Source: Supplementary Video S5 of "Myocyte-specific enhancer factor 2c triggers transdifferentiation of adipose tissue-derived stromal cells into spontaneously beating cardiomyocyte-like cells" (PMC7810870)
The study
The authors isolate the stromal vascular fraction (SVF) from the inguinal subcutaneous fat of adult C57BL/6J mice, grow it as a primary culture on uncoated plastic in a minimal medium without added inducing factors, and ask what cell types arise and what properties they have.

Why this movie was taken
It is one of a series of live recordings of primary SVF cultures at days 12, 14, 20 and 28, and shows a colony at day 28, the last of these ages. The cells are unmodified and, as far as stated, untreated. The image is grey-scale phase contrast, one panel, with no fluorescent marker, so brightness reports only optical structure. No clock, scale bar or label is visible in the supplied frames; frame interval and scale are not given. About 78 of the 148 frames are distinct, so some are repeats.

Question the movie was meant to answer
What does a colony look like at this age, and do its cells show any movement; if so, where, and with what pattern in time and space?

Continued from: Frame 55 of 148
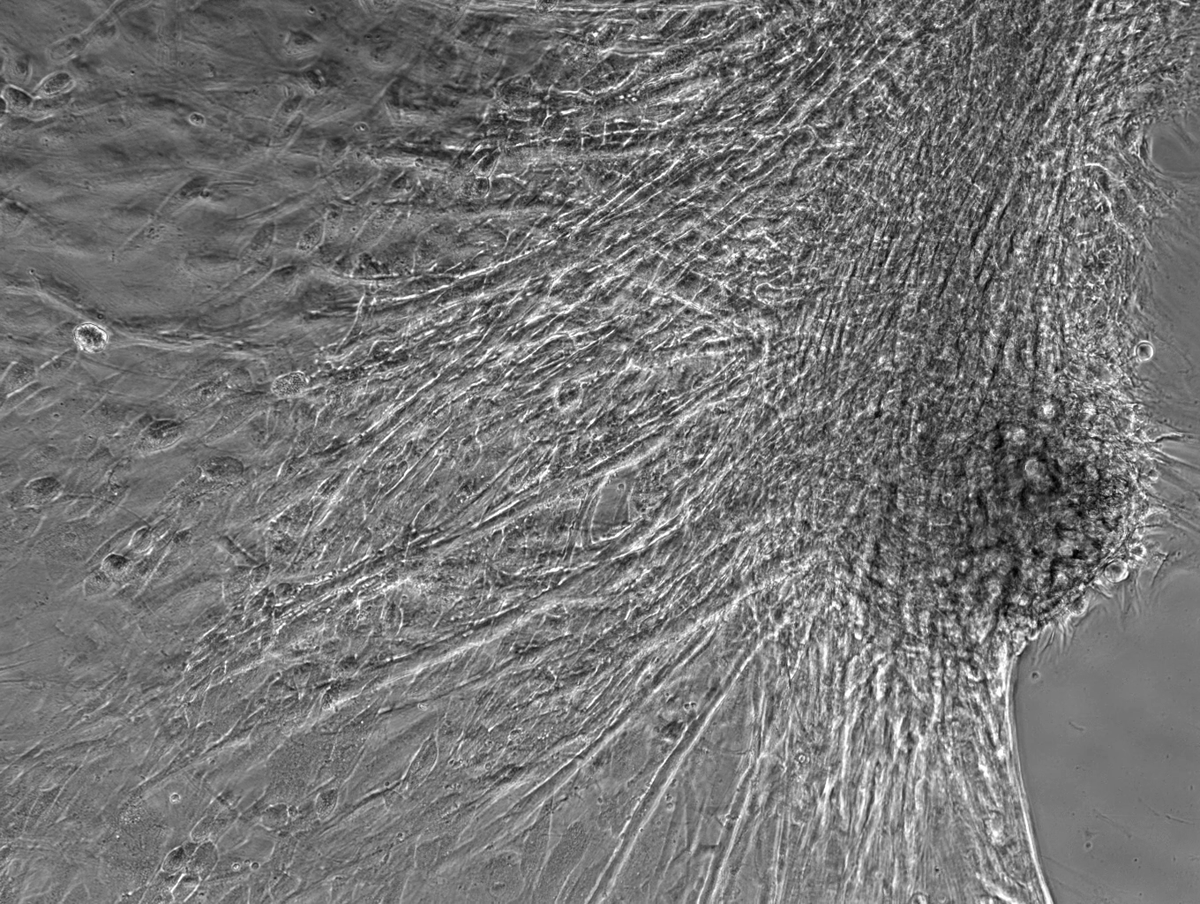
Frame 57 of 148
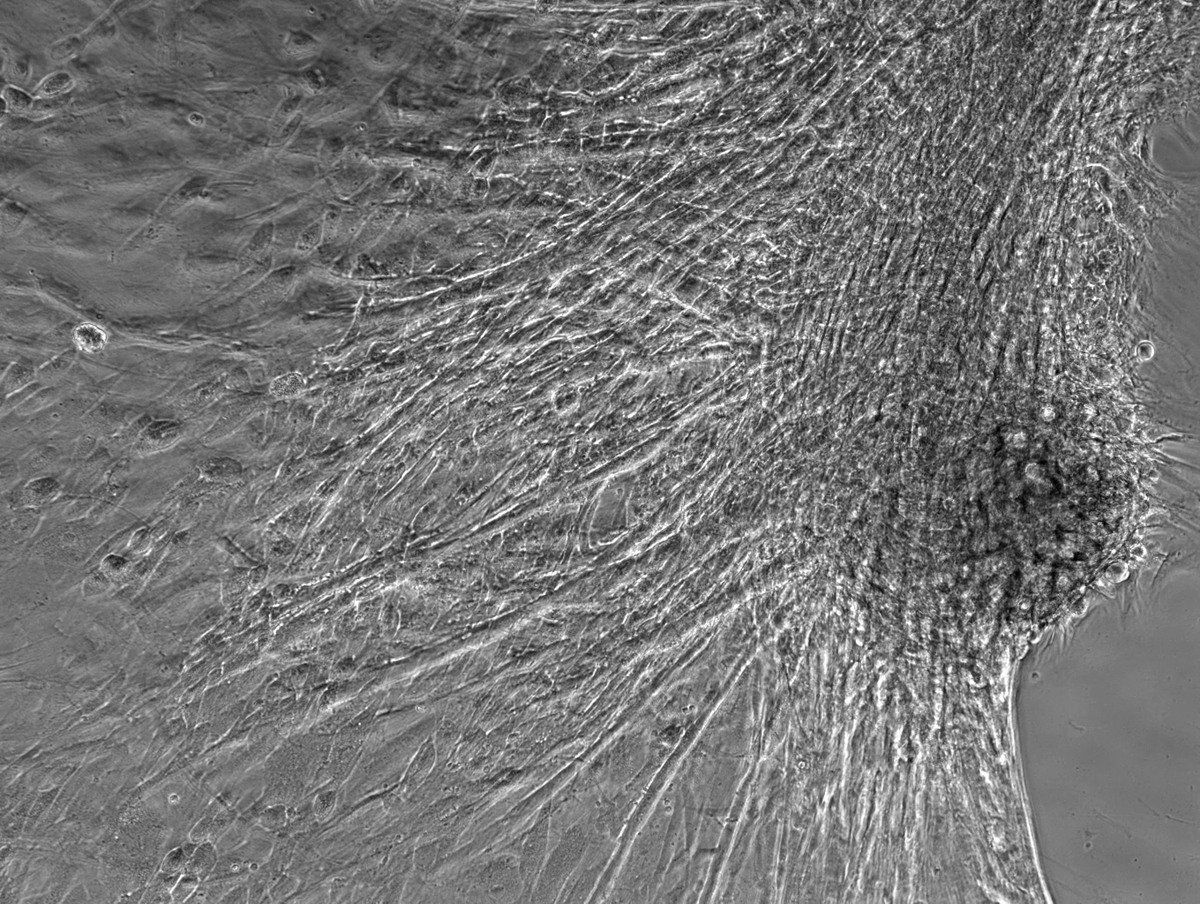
The colony is still completing its fourth relaxation. The junction takes two similar steps toward the lower fan and is close to its rest position by the end. The mound's surface cells follow by about a third as much, the free-edge corner eases outward, and the nearby flat cells move back outward by a small amount. The return has slowed compared with the previous interval, which fits actomyosin force decaying, probably as calcium is cleared, with stretched matrix and anchored neighbours supplying the recoil.

The upper lower-fan bundles look more crumpled as this happens, although their cells are spreading slightly apart along the fan. They are therefore not buckling because the fan shortens; a change in height as the layers flatten is a likelier cause.

The side fan lengthens and returns with the mound. Its ends do not approach each other, so no separate contraction follows this beat, in contrast to the one that followed the third. That again argues against a fixed link between mound relaxation and side-fan activity. No fifth contraction has begun.

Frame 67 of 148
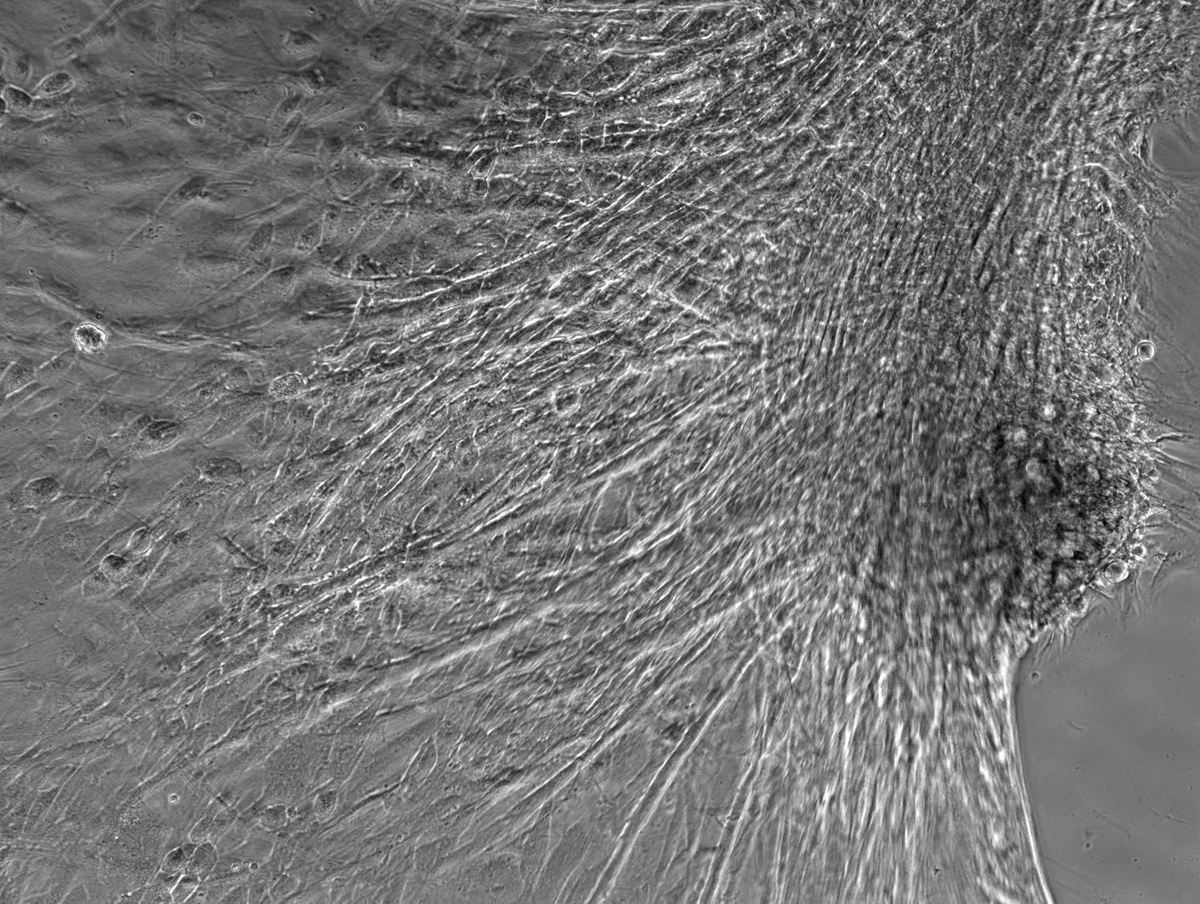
The colony is firing a fifth contraction, sixteen frames after the fourth began. For most of the interval the mound and lower fan only finish a slow creep and then hold still. Within the last frame, the lower fan, its junction with the mound and the inner side bundles streak along their own axes. Only about a quarter of a full stroke has been covered, so this frame catches the contraction early. The mound's surface cells shift slightly and stay sharp, as do the outlying flat cells. The fast motion is concentrated around the junction, as in earlier beats, and streaks converge on the mound from two fans at once, suggesting linked cells activated nearly together, probably by a shared calcium rise.

The side fan stays quiet throughout this rest, so no separate contraction there precedes this beat. Gaps between mound onsets are now about seven, eleven, thirteen and sixteen frames. They lengthen in order, as if pacemaker-like cells recovered more slowly, but the opening relaxation implies a gap of at least nineteen frames before frame 20. An unstable trigger fits as well as progressive slowing, and skipped frames could distort the spacing.

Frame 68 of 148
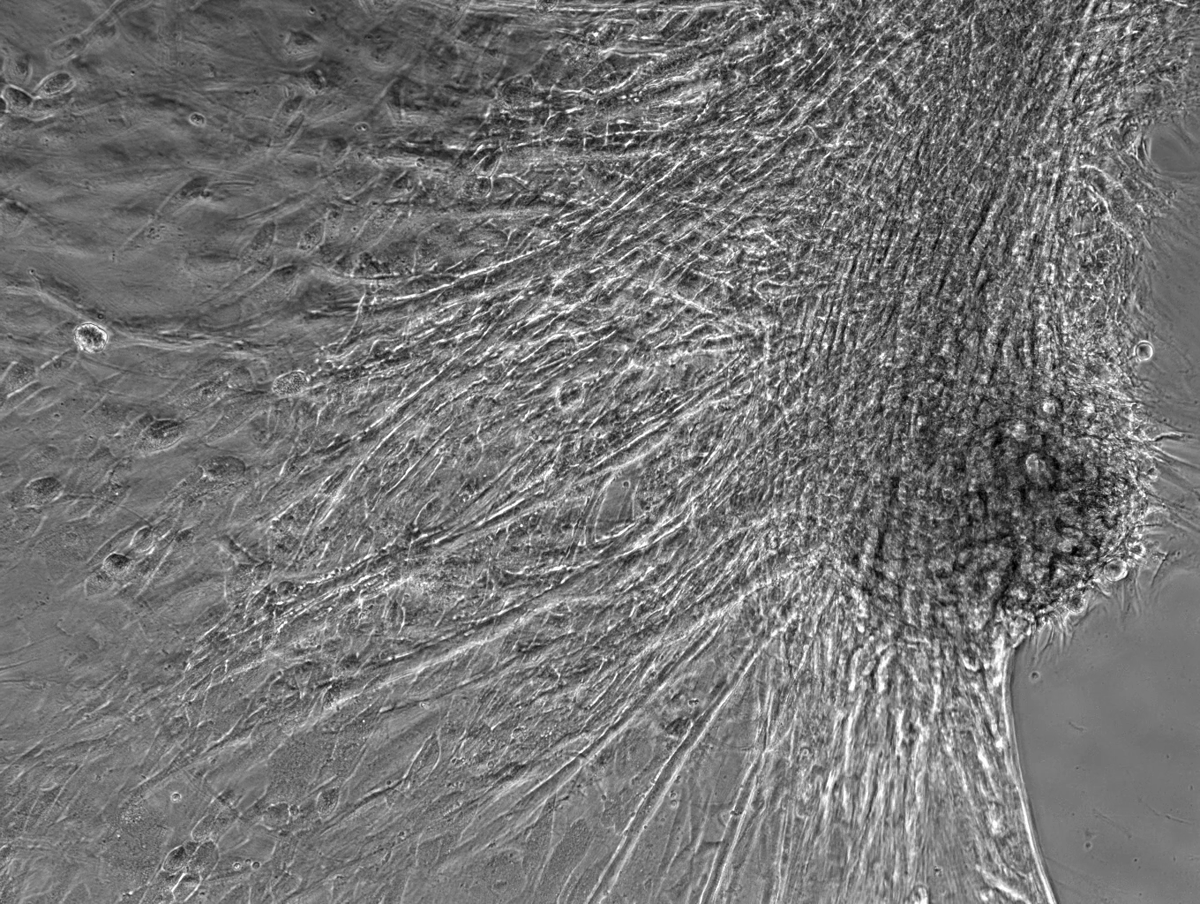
The colony carries its fifth contraction nearly to full shortening. Most of the streaking has gone, and cells at the junction now sit well farther from the lower fan, while the mound's surface cells have moved the same way by about a third as much. The tissue between them is therefore compressed, which again places shortening in and around the mound. The free-edge corner is drawn inward, and the spindle side of the mound is slightly darker and more folded, as expected of bunched layers. Lower-fan bundles look wavy near the mound once sharp, so their straightness in frame 67 was largely blur.

The outer side fan is also pulled in strongly, and its outer half is starting to shorten, just behind the mound, as in the second beat. The nearby flat cells are drawn toward the mound more than in the third and fourth beats. Here the two groups act almost together, without a separate side-fan contraction beforehand.

The fast phase still settles within about one frame of the streaking, and the stroke is as large as before. That makes contractile fatigue a weak explanation for the wait; a slower trigger is more probable, with calcium-driven actomyosin still responding briskly.

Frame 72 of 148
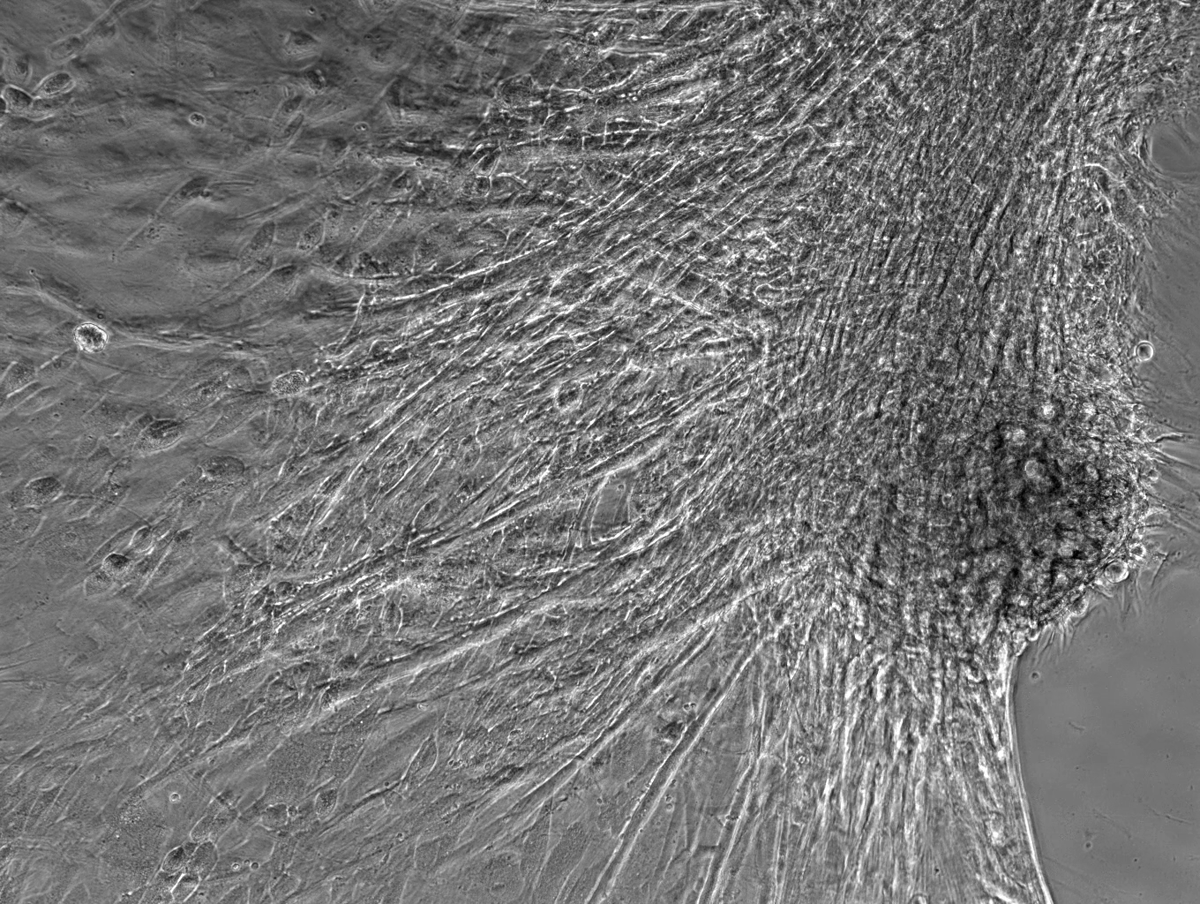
The colony reaches full shortening in its fifth contraction and then releases. The junction moves slightly farther from the lower fan in the first frame, then turns back and returns over the next three, until more than half of the displacement is recovered. The mound's surface cells follow by less, and the free-edge corner shifts outward. The spindle side of the mound turns slightly paler as its bunched layers probably spread. The side fan, which shortened together with the mound, stays shortened for about two frames and then also begins to lengthen, and the nearby flat cells ease outward. The return is still incomplete.

Release begins about three frames after onset, as in most earlier beats, although the gaps between recent beats lengthened from about seven to sixteen frames. The active phase therefore seems set within the contracting cells, probably by calcium clearance and actomyosin relaxation, while the wait for the next trigger varies. Skipped frames keep that timing approximate, and phase contrast shows neither calcium nor electrical activity.

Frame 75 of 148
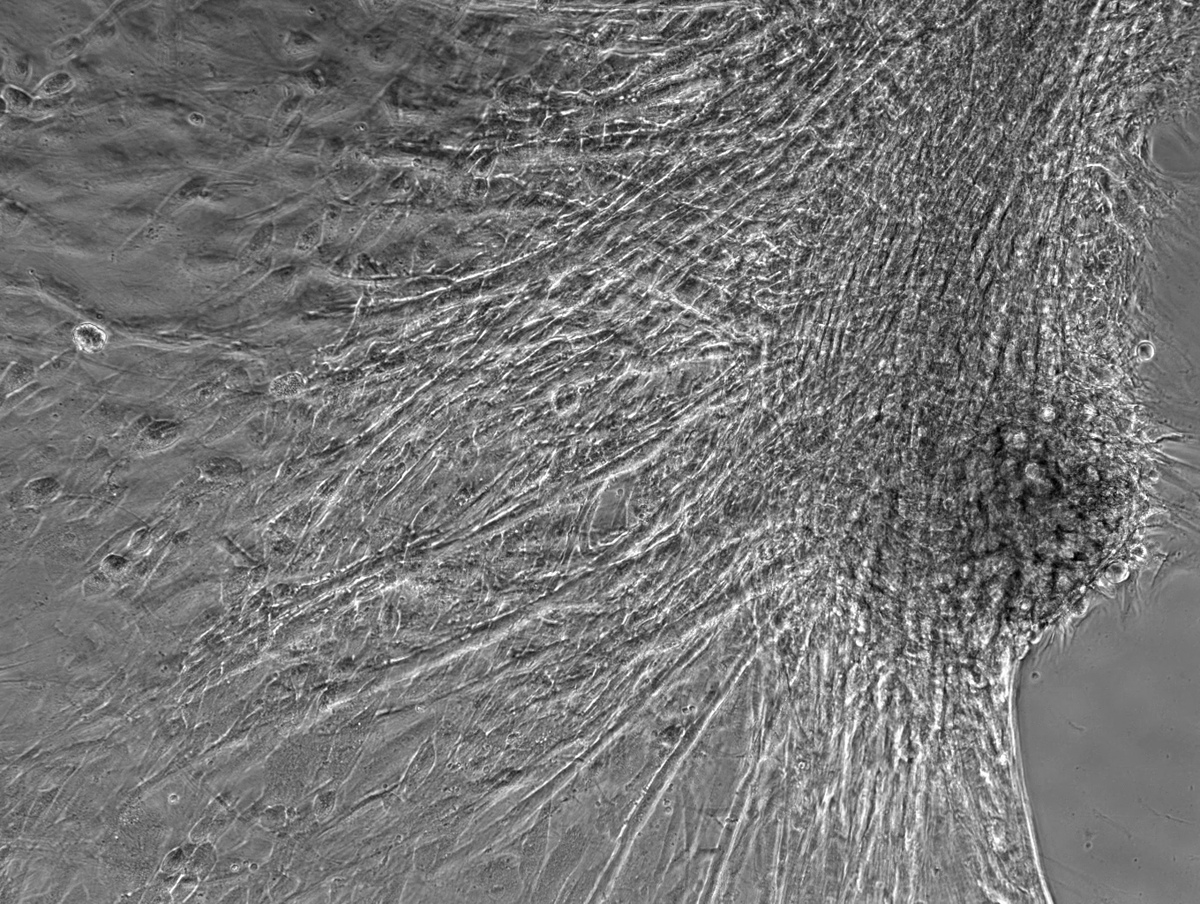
The colony is completing its fifth relaxation and settling back toward rest. The junction slips farther toward the lower fan in steadily smaller steps. The mound's surface cells move less, the free-edge corner eases slightly outward, and the nearby flat cells return outward to their resting place. This decelerating return repeats earlier beats and suits actomyosin force falling, probably as calcium is cleared, until the recoil of stretched matrix and anchored neighbours is nearly spent. The upper lower-fan bundles again look more crumpled as the tissue relaxes.

The side fan, which shortened together with the mound in this beat, lengthens along with it, and its ends show no new approach. It behaves here as it did after the second beat, the other joint contraction, when no separate side-fan contraction followed. That supports the idea that this group shortens once, either with the mound or apart from it, rather than answering every mound relaxation. No sixth contraction has begun, about eight frames after the last onset, which is within the range of earlier waits.

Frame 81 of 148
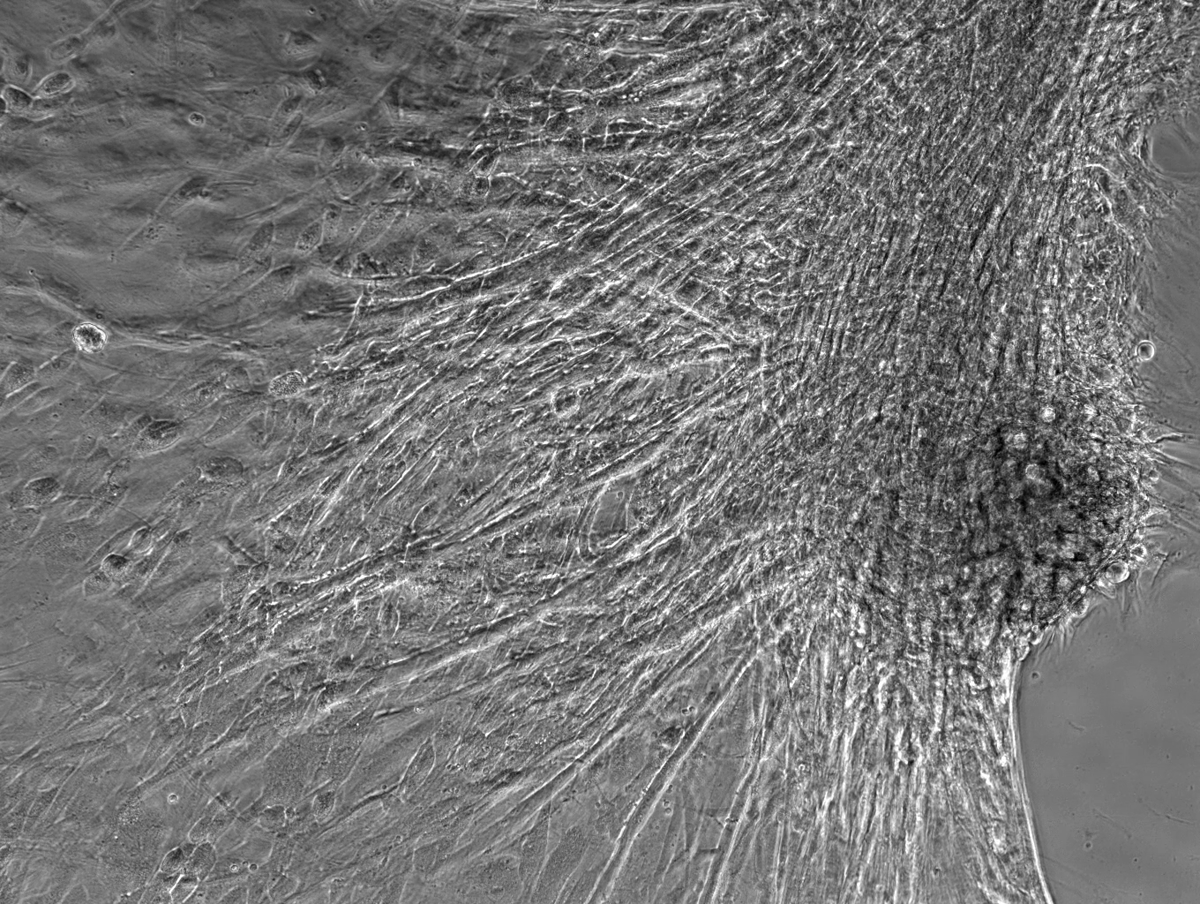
The mound is resting after its fifth beat, and the side fan contracts by itself. The mound's surface cells, its junction with the lower fan and the free-edge corner finish a very slow creep and then hold still. Over the last two frames, the outer part of the side fan is drawn along its axis toward the upper colony while the fan's upper, inner end moves toward it. The oblique bundles between look straighter and more clearly separated, and nearby flat cells are pulled slightly inward.

The ends approach each other by the same pattern and amount as at frame 17, with the mound still. Towing by the mound's recoil cannot explain that, and neither can focus, so these bundles are probably shortening as a second linked group through their own actomyosin. This is the third separate contraction seen there, after those that began near frames 15 and 43; between them the group shortened with the mound in the second and fifth beats. The mound and side fan therefore seem to have loosely coupled triggers that sometimes coincide. No sixth contraction of the mound has begun about fourteen frames after the last onset.

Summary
The day-28 colony works as a mechanically linked contractile tissue with at least two groups that can shorten separately. The main group lies along the thick band through the mound. The movie opens with this group contracted: frame 1 matches shortened frame 29, and release is under way from the first frames. Five contractions follow, starting near frames 20, 27, 38, 51 and 67. Each draws the mound–lower-fan junction away from that fan, moves the mound's surface cells less than half as far, and slightly darkens and folds the mound's spindle side. Shortening takes one to two frames; release begins two to three frames after onset and tails off over several more. The side fan contracts alone near frames 15, 43 and 80, and together with the mound in the second and fifth beats. The driver is probably a shared calcium rise acting on actomyosin; neither was imaged here, but a companion calcium movie of a day-28 cluster shows elongated cells brightening together repeatedly. After frame 81 the mound contracts several more times, including near frames 84, 91, 124 and 140.

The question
At day 28 the colony is a multilayered mound with converging fans of spindle-shaped cells or bundles, surrounded by flat, spread cells. It moves by repeated, synchronised contraction and relaxation, centred on the mound and its junction with the lower fan. Nearby flat cells are drawn inward by roughly a tenth to a fifth of the junction's movement, while the bare plastic stays fixed. Frames 20–21, 27–28, 38–39, 51–52 and 67–69 show contraction; frames 23–25, 30–33, 41–43, 53–57 and 70–75 show release.

The movie answers clearly on appearance, presence and location of movement. It answers timing partly: beats recur unevenly, but an unknown frame interval and jumps that suggest missing frames, especially between about 105 and 120, prevent a true rate. It does not identify the contractile cell type, and unstimulated beating rests on the stated culture conditions.

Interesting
1. Waiting time varies more than beat duration. Onset gaps are about 7, 11, 13 and 16 frames, then about 17 and 7, and the unseen opening beat preceded frame 20 by at least 19. The return of a short gap argues against simple progressive slowing; an unstable pacemaker or extra beats fit better. Confidence is moderate for the pattern, low for the cause. Longer, timestamped calcium and voltage imaging with temperature control would test this.

2. The side fan contracts while the mound rests. Its two ends approach each other, shortening its outer half by roughly 1–2%, which neither focus nor towing by the still mound explains. It also contracts separately near frame 138. A second contractile group with its own, loosely coupled trigger is therefore likely. Confidence is fairly high for the separate shortening, low for the coupling mechanism. Regional calcium imaging and cutting the connecting bundles would test it.

3. Displacement grows steadily from just above the mound, through it, to the upper part of the lower fan, a shortening of about 3–4% along that band. The rest of the lower fan in view is carried along almost as a block, with its anchorage outside the field; its crumpled look at rest is not simple slack. Confidence is moderate to high. Laser cuts and staining for sarcomeric α-actinin, cardiac troponin, smooth-muscle myosin and connexin 43 would locate and identify the contractile, coupled cells.

